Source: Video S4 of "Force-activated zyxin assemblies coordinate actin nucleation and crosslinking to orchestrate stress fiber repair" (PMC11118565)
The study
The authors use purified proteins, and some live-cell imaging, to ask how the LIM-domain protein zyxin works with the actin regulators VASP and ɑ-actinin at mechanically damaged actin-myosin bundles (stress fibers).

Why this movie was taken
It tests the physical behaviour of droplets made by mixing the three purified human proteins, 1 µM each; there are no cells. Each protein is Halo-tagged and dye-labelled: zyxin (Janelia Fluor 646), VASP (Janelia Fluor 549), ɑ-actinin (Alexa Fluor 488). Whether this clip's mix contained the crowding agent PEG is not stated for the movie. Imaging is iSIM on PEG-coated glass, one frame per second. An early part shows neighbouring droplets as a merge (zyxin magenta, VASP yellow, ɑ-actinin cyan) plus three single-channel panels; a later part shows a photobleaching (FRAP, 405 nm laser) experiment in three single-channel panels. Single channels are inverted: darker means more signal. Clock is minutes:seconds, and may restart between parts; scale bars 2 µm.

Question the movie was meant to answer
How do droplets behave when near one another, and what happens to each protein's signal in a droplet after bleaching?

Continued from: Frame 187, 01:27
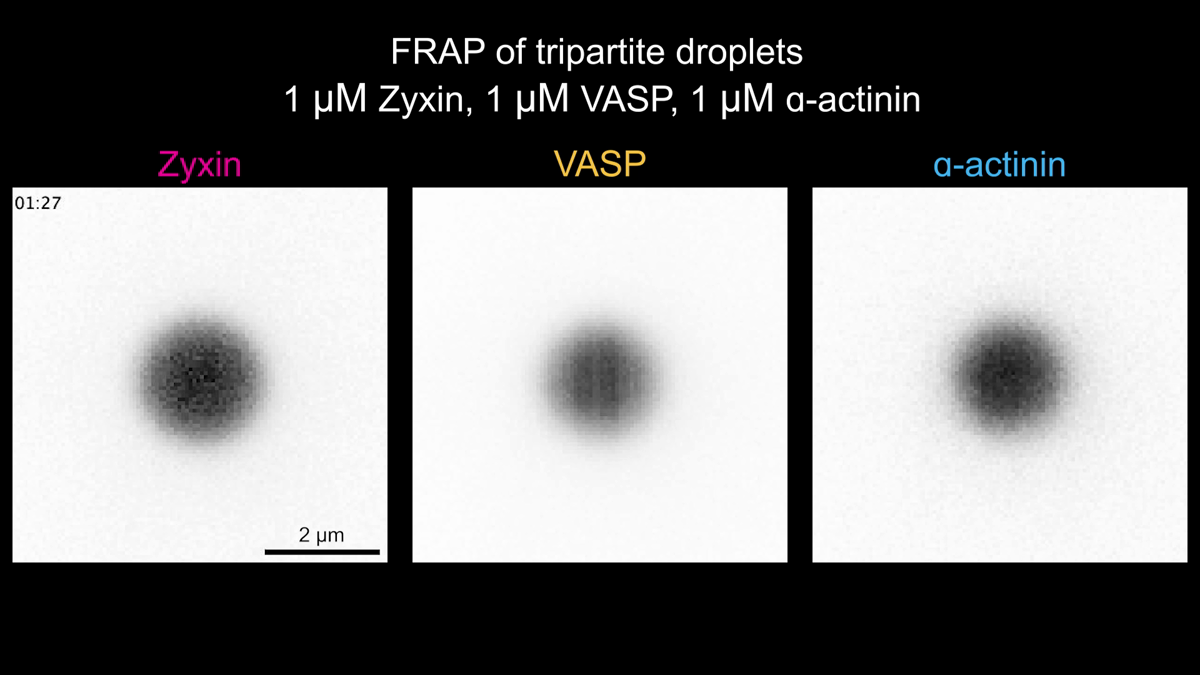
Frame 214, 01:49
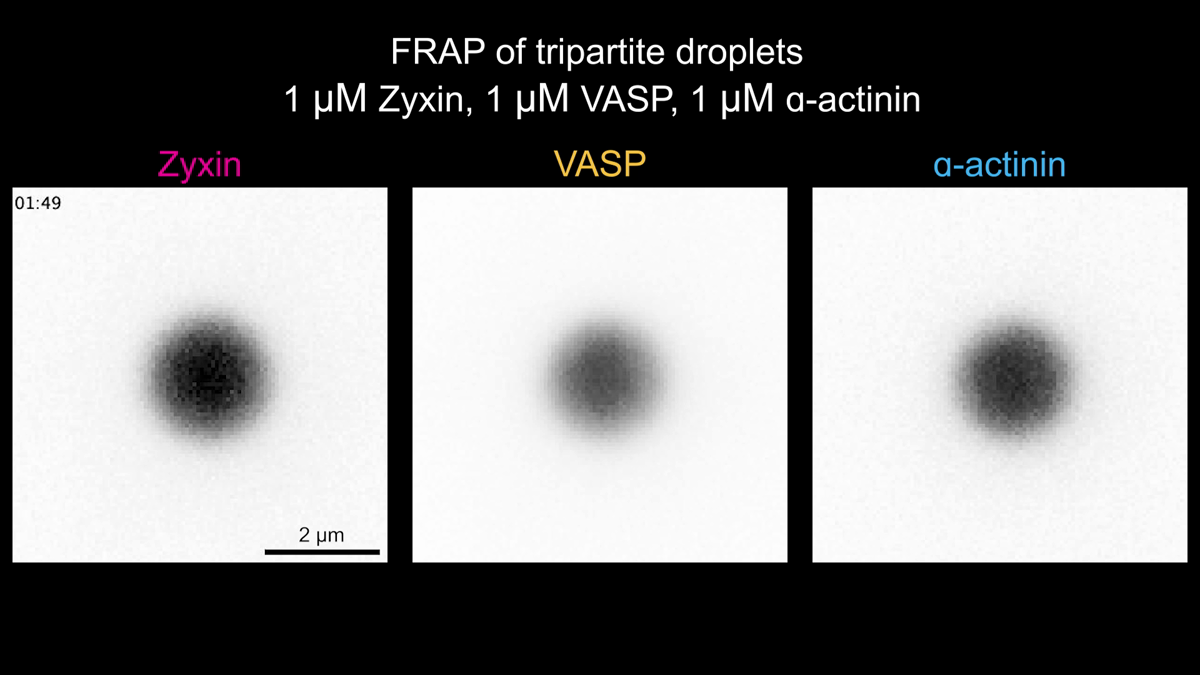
The droplet shows no clear net uptake over these 22 seconds, so the plateau suggested at 01:27 now looks likely. Zyxin's signal summed over the whole droplet stays within a few per cent of its level just before 01:27, and VASP's and α-actinin's slip slightly if anything. Zyxin's centre looks denser at 01:49 than at 01:27, but in a narrower disc, and 01:30 was a pale, wide-disc moment from which almost any later frame looks like a gain. All three darken together in a narrower disc at 01:38 and pale by 01:42, which again fits movement through focus. A flat signal need not mean exchange has stopped: fluorescent and bleached copies may now enter and leave in balance, or imaging may bleach new arrivals as fast as they come.

Zyxin's centre is now nearly black, approaching its pre-bleach appearance, but the saturated baseline prevents any claim of full recovery. VASP remains mid-grey, well below its starting signal. The proteins therefore probably do not leave as one fixed complex: zyxin can turn over while much of the VASP stays, as expected if the tetramer keeps some bonds when others release. Scarce VASP in solution, or imaging bleaching of its dye, could look similar.

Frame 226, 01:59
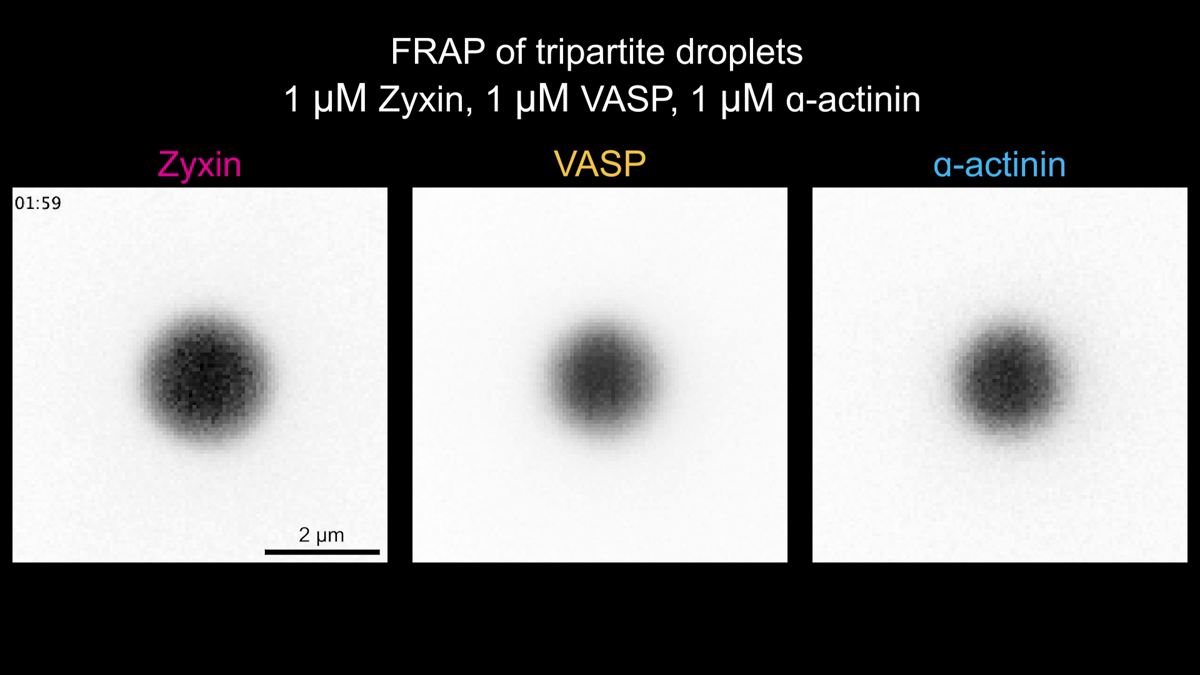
The droplet shows no net exchange beyond its usual flicker over these ten seconds, although balanced swapping of molecules probably continues. VASP and α-actinin darken by 01:51 to 01:53, pale at 01:54, then vary again. VASP's darker look at 01:59 only matches what it had at 01:53, so it is not evidence of late uptake.

The flicker is not always shared: at 01:56 α-actinin is at its darkest while VASP is only middling, and at 01:59 zyxin fills a wider disc than α-actinin. A droplet moving through focus between exposures explains this better than zyxin spreading into an outer layer.

Zyxin holds its high signal without a clear further rise, as it had over the preceding 22 seconds, which strengthens the case for a plateau. The display's saturation and imaging bleaching still keep its height from being read as a true mobile fraction. VASP remains below its starting signal. The condensate is still round, so its liquid shape persists while its proteins show unequal recovery.

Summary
Zyxin, VASP and α-actinin condense together into dense, round droplets, probably because each partner has several binding sites and the partners crosslink into a network. In the first part (00:00–00:13), a smaller droplet wandered in three dimensions beside a nearly fixed larger one. It approached and retreated several times, with steps of about 0.5 µm per second, as thermal motion would produce, without any clear attraction. At 00:14 the two coalesced, and by 00:15 all three proteins formed one sphere, about 2.3 µm wide, that persisted to 00:18. Bonds inside therefore probably break and re-form quickly enough for surface tension to reshape the whole body.

In the second part, with the clock restarted, the laser bleached nearly a whole droplet at 00:05–00:06 without dissolving it. Zyxin then recovered strongly, on a scale of about 30 seconds, and levelled off from about 01:20. VASP and α-actinin gained less, mostly early. Fluorescent copies probably entered from solution as bleached ones left, to an extent that differs between proteins.

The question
The movie answers the first half clearly for one pair: neighbouring droplets drift separately, then fuse and round up within about a second of contact (00:12–00:18, especially 00:14–00:15), as liquids do.

It answers the second half partly. After bleaching at 00:05–00:06, zyxin recovers most (compare 00:06, 00:21 and 01:59): summed over the droplet, at most about two-thirds of the lost signal. VASP regains at most about a quarter of its summed loss, half of that gain by about 00:16, and stays below its starting signal. α-Actinin lost least and regained roughly 40% of its summed loss, mostly by 00:11, with little clear gain afterwards. Saturated baselines make the zyxin and VASP figures upper limits, and movement through focus, unequal bleaching and a single droplet prevent firm fractions. Near-whole-droplet bleaching mainly tests exchange with solution; it does not by itself prove a liquid (PMC9758202).

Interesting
1. Zyxin regained much more signal than VASP, and VASP stalled early rather than climbing slowly. Most VASP tetramers may rarely release all their bonds at once, or VASP may be scarce in solution, so the proteins would not exchange as one complex. Confidence is moderate that recovery differs, low on the cause. Test tetramerization-deficient VASP, swap the dyes and measure each protein's concentration in solution.

2. Fusion took about a second or less, whereas zyxin recovery took tens of seconds. Bond swapping inside may be fast while escape, surface crossing or resupply is slow. Confidence is moderate, since the two parts probably show different droplets. Bleach a small internal spot and a whole droplet, and vary droplet size and soluble protein.

3. Zyxin kept a rim after bleaching that was brighter than the centre at 00:06–00:08, levelled by about 00:09–00:14 and was gone by about 00:21, while VASP and α-actinin changed much less. Zyxin may spread inward over roughly ten seconds, from an edge bleached less or from fresh protein entering there. Confidence is moderate that the rim filled in, low on its source. Half-bleach a droplet and image all three proteins simultaneously, unsaturated and in z-stacks, with swapped dyes.

